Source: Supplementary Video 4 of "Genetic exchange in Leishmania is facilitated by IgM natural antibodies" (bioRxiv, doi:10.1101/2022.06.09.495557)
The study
The authors ask whether components of vertebrate host blood, including the antibody IgM, affect how Leishmania parasites behave and exchange genetic material, in culture and in the gut of the sand fly that carries them.

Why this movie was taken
It shows live Leishmania major promastigotes (the flagellated form), grown to stationary phase and kept in culture medium with 20% fetal bovine serum plus purified bovine IgM at 50 µg/mL. It was taken 24 hours after seeding. Companion movies show parasites in serum without added IgM, with adult dog serum, or with peanut agglutinin (a lectin). Imaging is phase contrast in a single panel, with no fluorescent marker; grey levels are optical contrast, not a reporter. The strain, frame interval and real duration are not stated, and no clock is printed. Scale bar 50 µm.

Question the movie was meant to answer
After a day in medium containing IgM, how are the parasites arranged, and do they move or change their arrangement during the recording?

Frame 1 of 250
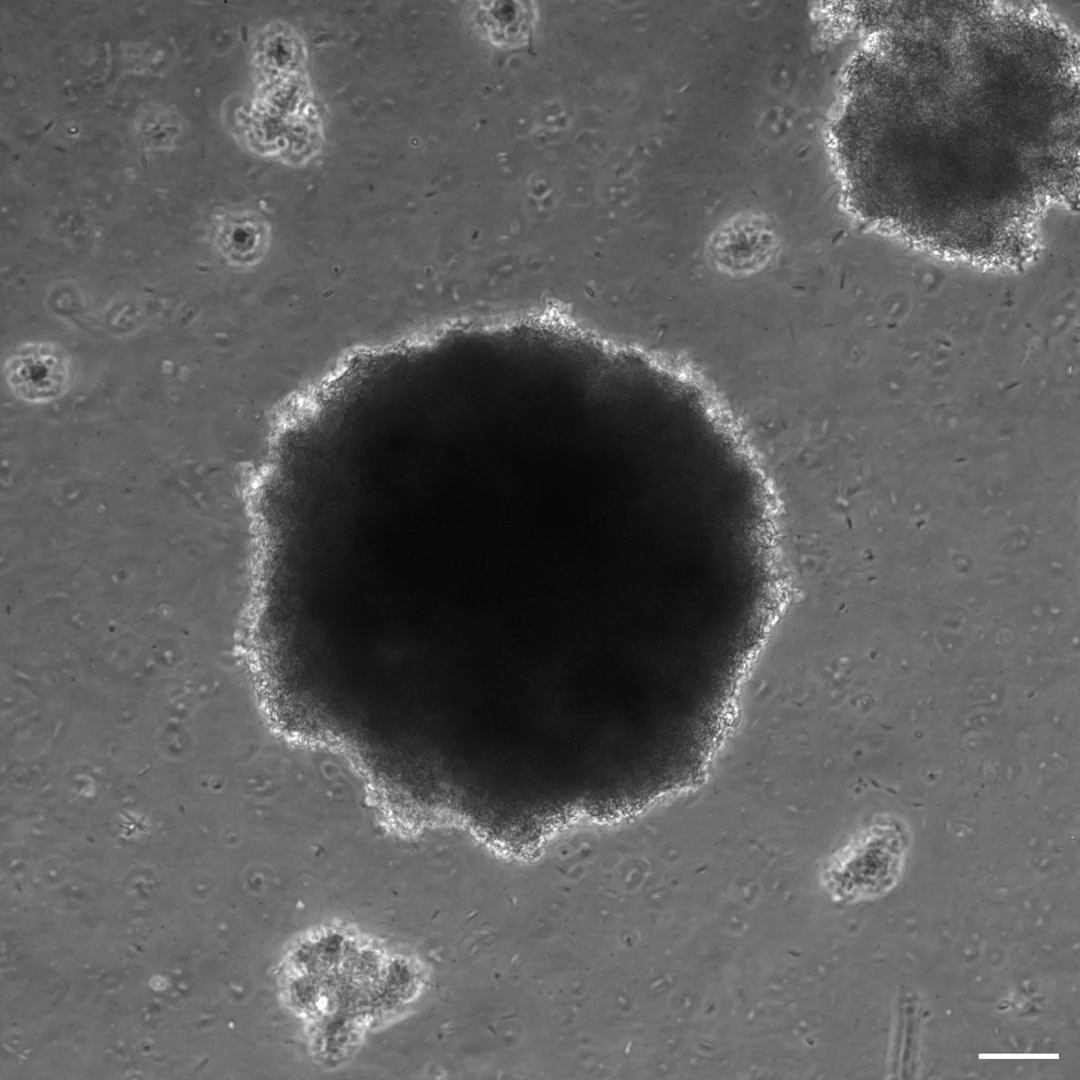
Leishmania major promastigotes have here gathered into dense, three-dimensional clumps, leaving a sparser population of single cells in the medium around them. Each promastigote is a slender cell, normally pulled along by the beat of one flagellum at its front end, and its surface is coated with glycoconjugates such as lipophosphoglycan. Stationary-phase cultures usually mix several forms, including fast-swimming infective metacyclics. Bovine IgM is a likely linker: as a pentamer with about ten binding sites it could bridge surface antigens on neighbouring cells, and fetal serum normally contains little of it. In other work, natural IgM in human serum binds promastigotes (PMC2903471); which surface molecule is bound here, perhaps a sugar, is not shown. Whether parasites held this closely stay motile matters because genetic exchange requires cell contact.

After 24 hours, the largest clump is roughly 330–340 µm across and thick enough to block light through its core, while its thinner rim resolves into packed, refractile cells. A second large mass and several clusters, about 35–100 µm across, lie nearby, and a rosette of a few slender cells sits beyond the base cluster, so aggregates of very different sizes coexist. They probably grow by capturing swimmers, merging, or division of trapped cells, but one frame cannot separate these. Nor can it show whether the cells are beating, or that IgM caused the clumping, which needs a matched culture without added IgM.

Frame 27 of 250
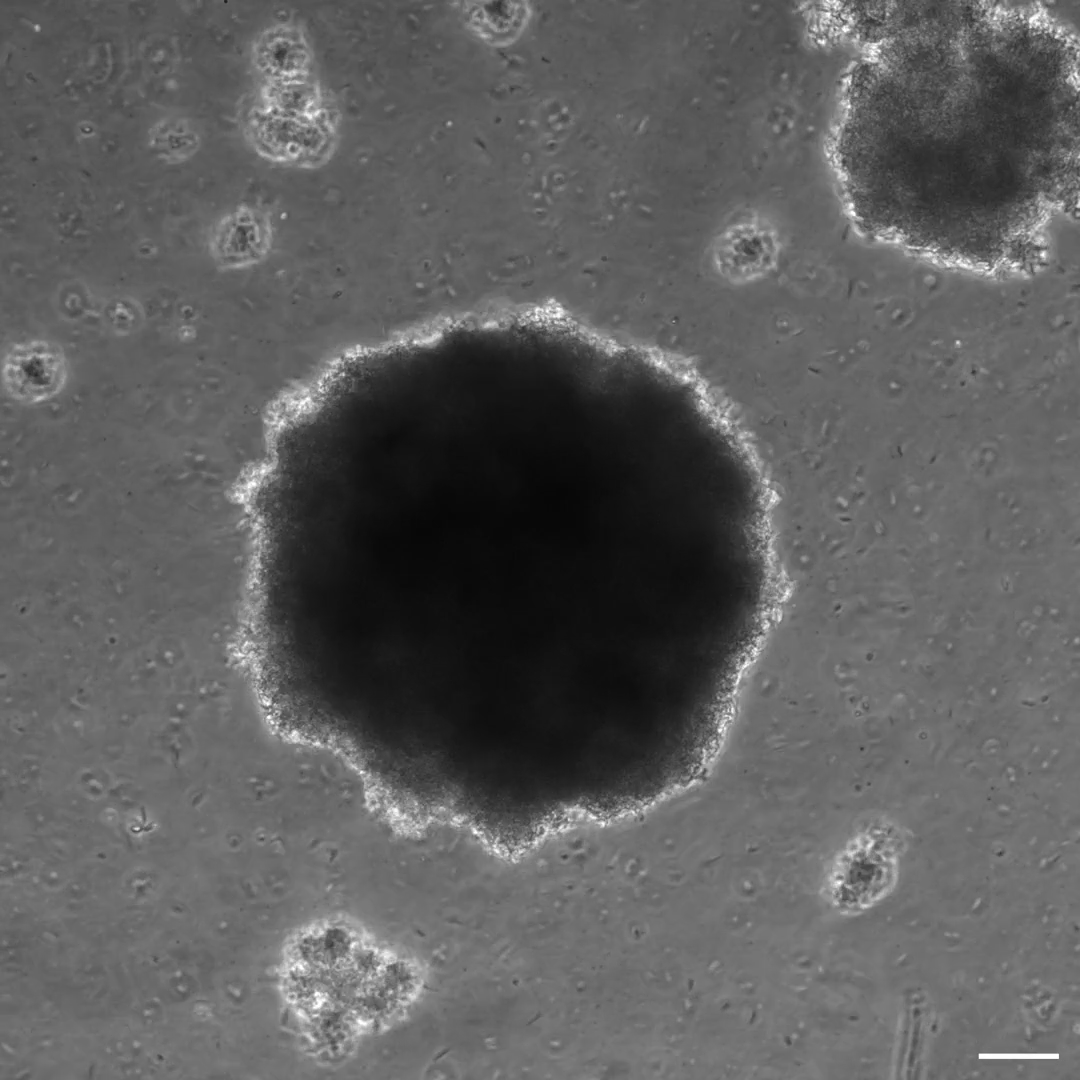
The clumped parasites are probably alive and beating: the small clusters work and turn while staying intact. The two-lobed cluster has shifted its lower lobe about 6 µm sideways relative to its upper lobe, the elongated cluster has changed its outline and moved about 5 µm, and the round ones show a new internal arrangement of cells. Because neighbours change in different ways, bulk flow is a poor explanation. More likely, attached promastigotes pull with their flagella through links that hold but flex, as multivalent IgM bridges could.

The largest mass keeps its place and overall outline, with only its rim tufts rearranging. Its many flagella probably pull in conflicting directions against high drag, and its core is too opaque to judge. Between the clumps some single cells plainly swim: during this interval one slender cell crosses about 70 µm in an almost straight line, while other small bodies around it hardly move. The free population is therefore mixed in motility. No clumps merge or break apart, and no net growth is evident.

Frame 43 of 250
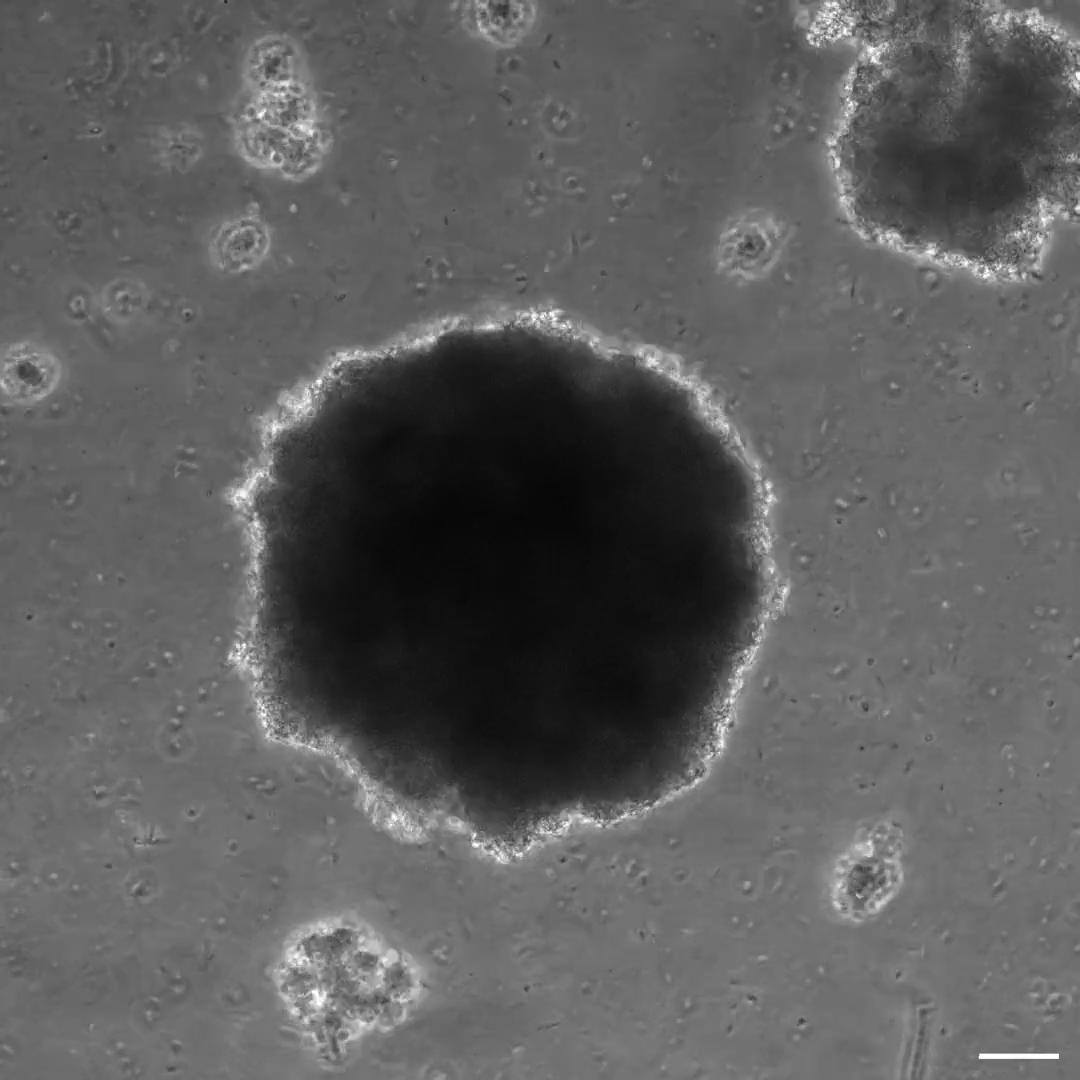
The small aggregates keep moving and flexing without losing their cells. The two-lobed cluster reverses: both lobes now travel together about 7–9 µm, undoing the earlier sideways shift and bringing the cluster nearer the round one below it, while its lower lobe tips at one end. The elongated one now has a compact body with a looser tuft at one end. This supports attached cells pulling against links that hold yet yield, though IgM's role remains inferred.

The second large mass changes mainly in contrast. The pale notch at its top edge, present from the start, becomes brighter and the dense region beneath looks patchier, but the notch is no wider and the mass is not paler overall. A slight tilt or change of depth could explain that as well as parasites moving out of the strip. The largest mass stays put, with only rim tufts changing shape and no increase in width. Free cells keep swimming around it, with no clear capture, escape or fusion of clumps.

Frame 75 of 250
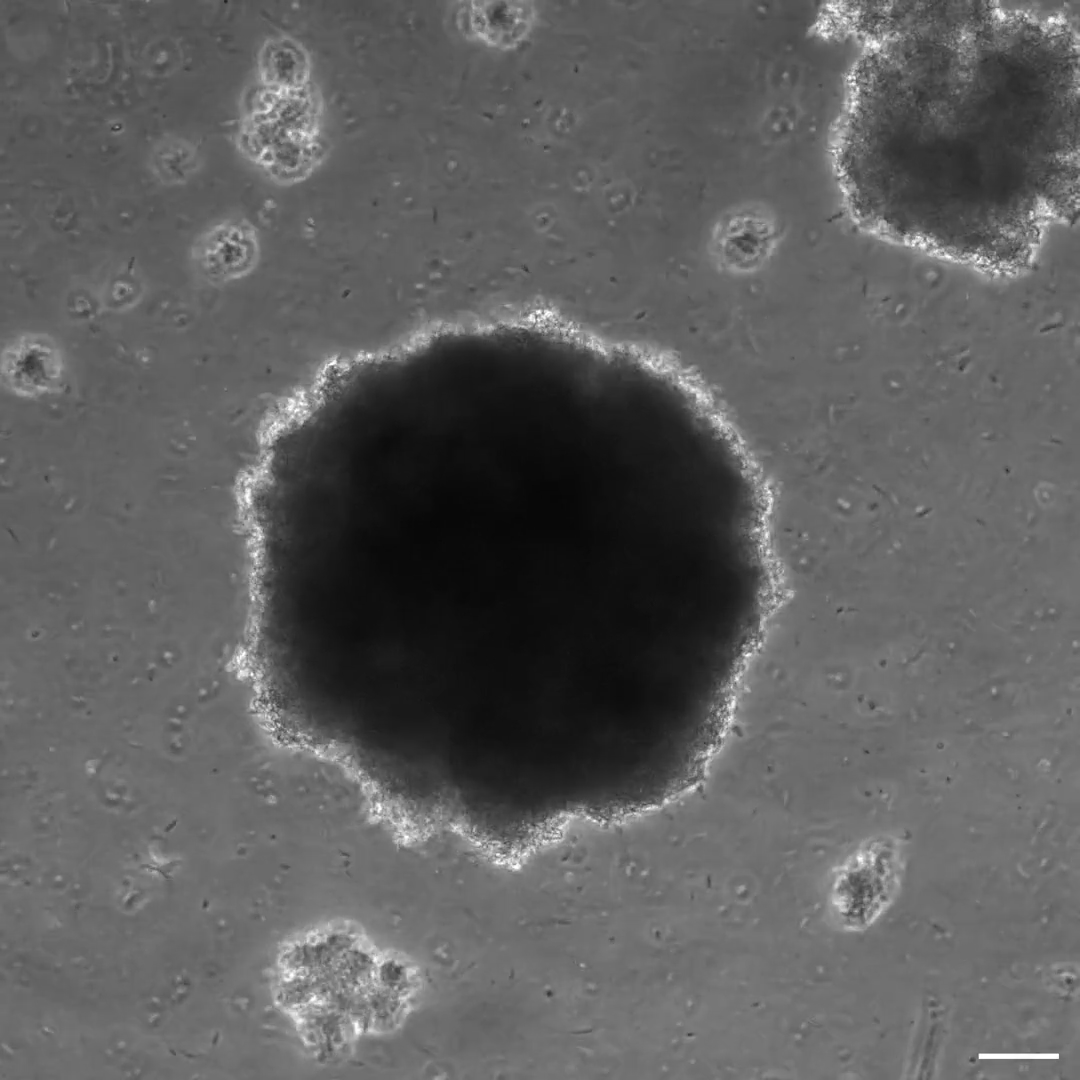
The smaller aggregates keep remodelling without falling apart, so the links between their parasites still yield under load and hold. In the two-lobed cluster, the upper lobe has become smaller and rounder above a narrower waist and has moved about 6 µm sideways while the lower lobe edges the other way, so the cluster bends at its junction. Its cells have probably repacked, though the lobe may partly have rolled in depth. The elongated cluster has drawn its loose tuft into a more compact spindle, and the round cluster below the two-lobed one has moved about 9 µm toward the leftmost cluster. These shifts differ in direction and timing, which favours local flagellar pulling over a common current.

The second large mass keeps its notch, which is no wider and less pale than before; that reversal fits tilt or a depth change better than progressive thinning. Its free edge and the neighbouring round cluster shift a few micrometres in a similar direction, so some motion may be shared there. The largest mass does not grow, but its rim nearest the base cluster slips about 5–7 µm around the circumference, further than the rest. Free cells continue to swim around it; no lasting capture, escape or fusion is clear.

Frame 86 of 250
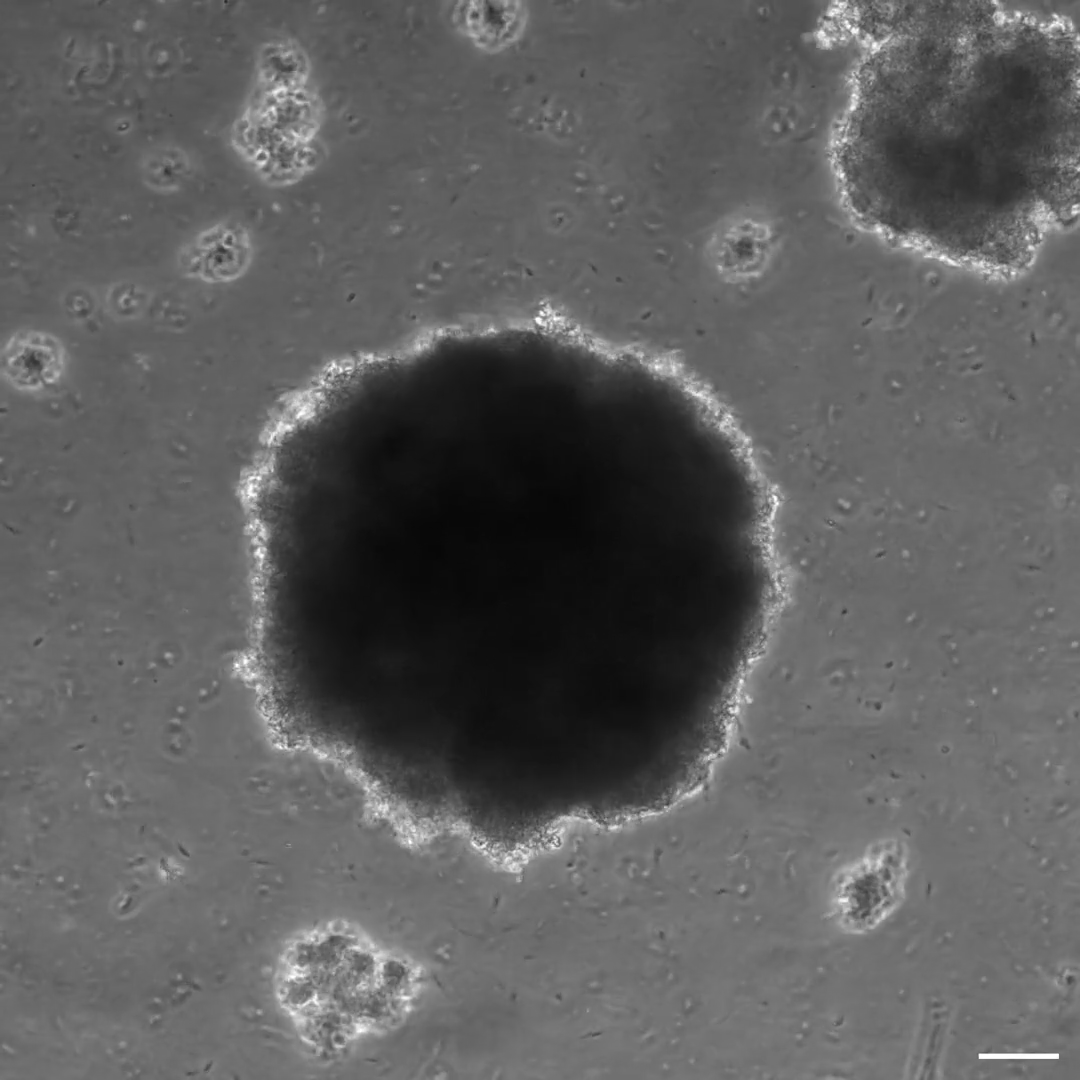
The small aggregates remain cohesive but mobile, each moving its own way. The round cluster below the two-lobed one goes on drifting about 5–9 µm toward the leftmost cluster, passing alongside the largest mass more than leaving it, while the round one beside the second large mass shifts about 3–5 µm in another direction. This again argues for forces generated by each cluster's own parasites, probably flagellar beating, more than a shared current. The two-lobed cluster keeps both lobes joined, but its upper lobe loses its crisp, round outline, consistent with cells repacking or rolling in depth.

The largest mass shifts slightly as a body, about 2 µm toward the elongated cluster, and its pale rim looks broader on the side facing the round clusters. Surface parasites may be loosening there, or the mass may be rolling slightly; its dark core does not change in size. Single cells continue to swim past, and no aggregates fuse or break apart.

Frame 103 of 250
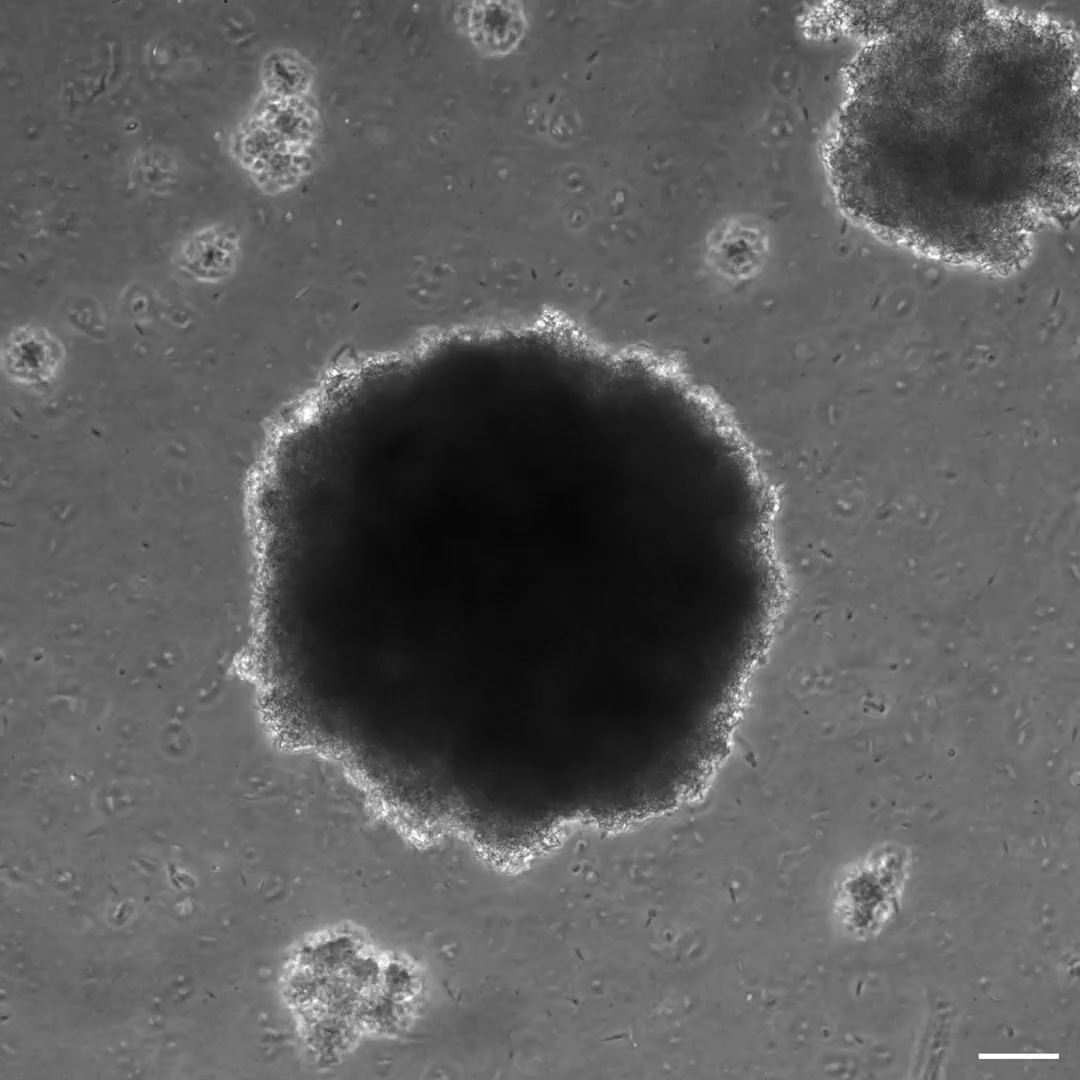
The second large mass is now moving as a body: its free edge advances about 5 µm toward the round cluster beside it, while its projecting tuft swings about 7 µm. The parasites stay bound together, so the whole aggregate is probably turning or rocking under the summed pull of its flagella. Its neighbour retreats by a similar amount, so the gap does not close and weak local flow may add to the motion. The interior does not become measurably paler, which makes rocking a better account than loss of cells from the middle.

The small clusters go their own ways. The one below the two-lobed cluster drifts about 6 µm one way, while the two-lobed cluster shifts about 5 µm along a different line and its upper lobe becomes crisp and round again. That reversal suggests lobes rolling in and out of focus, with the junction acting as a flexible hinge.

The largest mass edges another 2 µm toward the elongated cluster without clear turning, its pale rim broadening slightly, so surface loosening or slight rolling remains possible. Single cells keep swimming; no clumps fuse or separate.

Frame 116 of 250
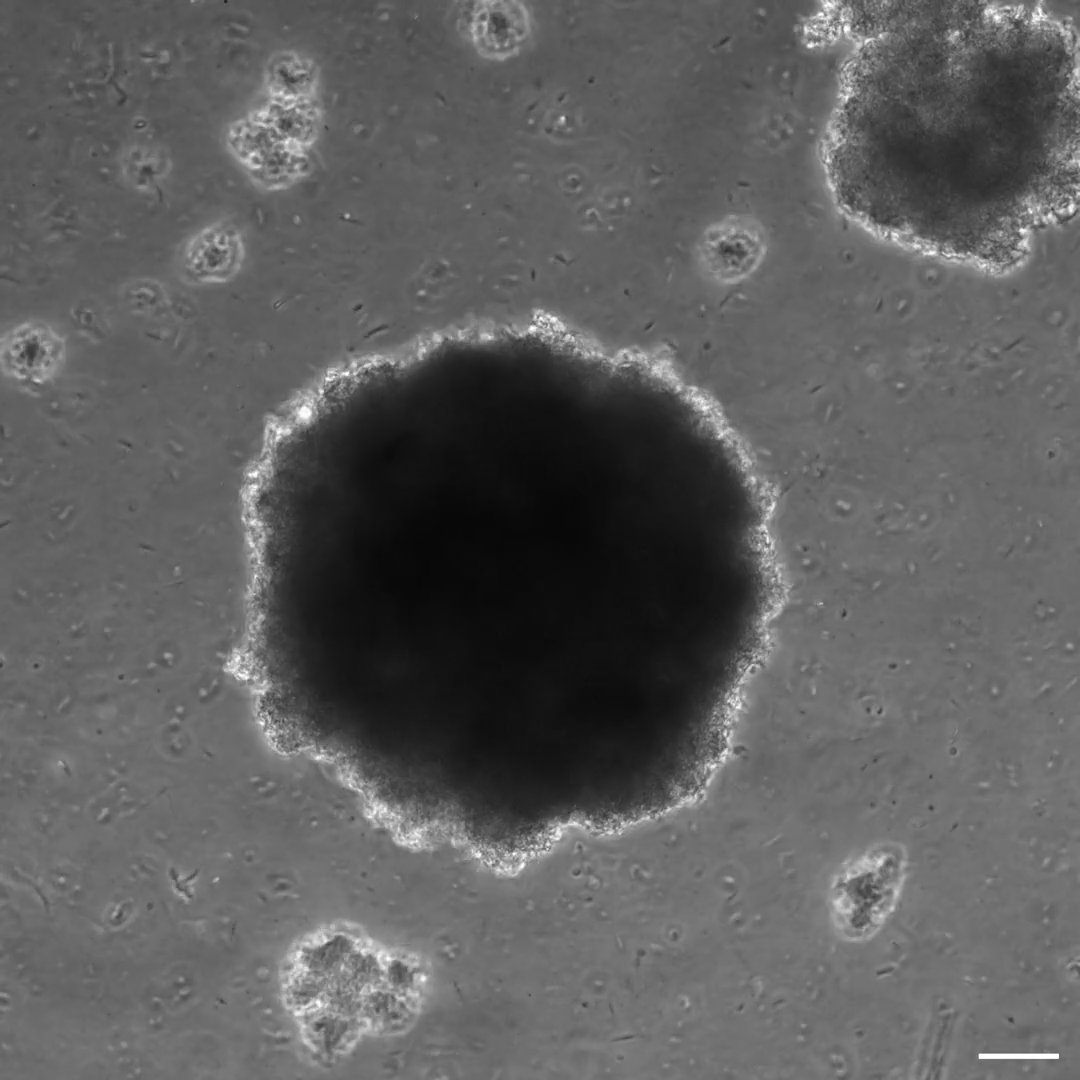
The largest aggregate moves slightly as a body and reverses: its rim shifts on average about 2 µm away from the second large mass, with single tufts moving up to about 4 µm. The unequal movement around the rim suggests slight rolling or local yielding more than a clean slide. Its parasites stay bound throughout, and the core remains too opaque to show whether the cells inside contribute.

A single shared current remains a poor explanation, because the cluster near the base moves about 2 µm the opposite way. The two-lobed cluster bends further: its upper lobe moves about 3 µm one way and the lower lobe slightly the other, and the junction looks narrower, yet holds. The second mass stops advancing, with its dark zone unchanged in extent, while its projecting tuft swings about 4 µm, as rocking or a flexible tuft would produce. Single cells keep swimming; no clumps fuse or separate.

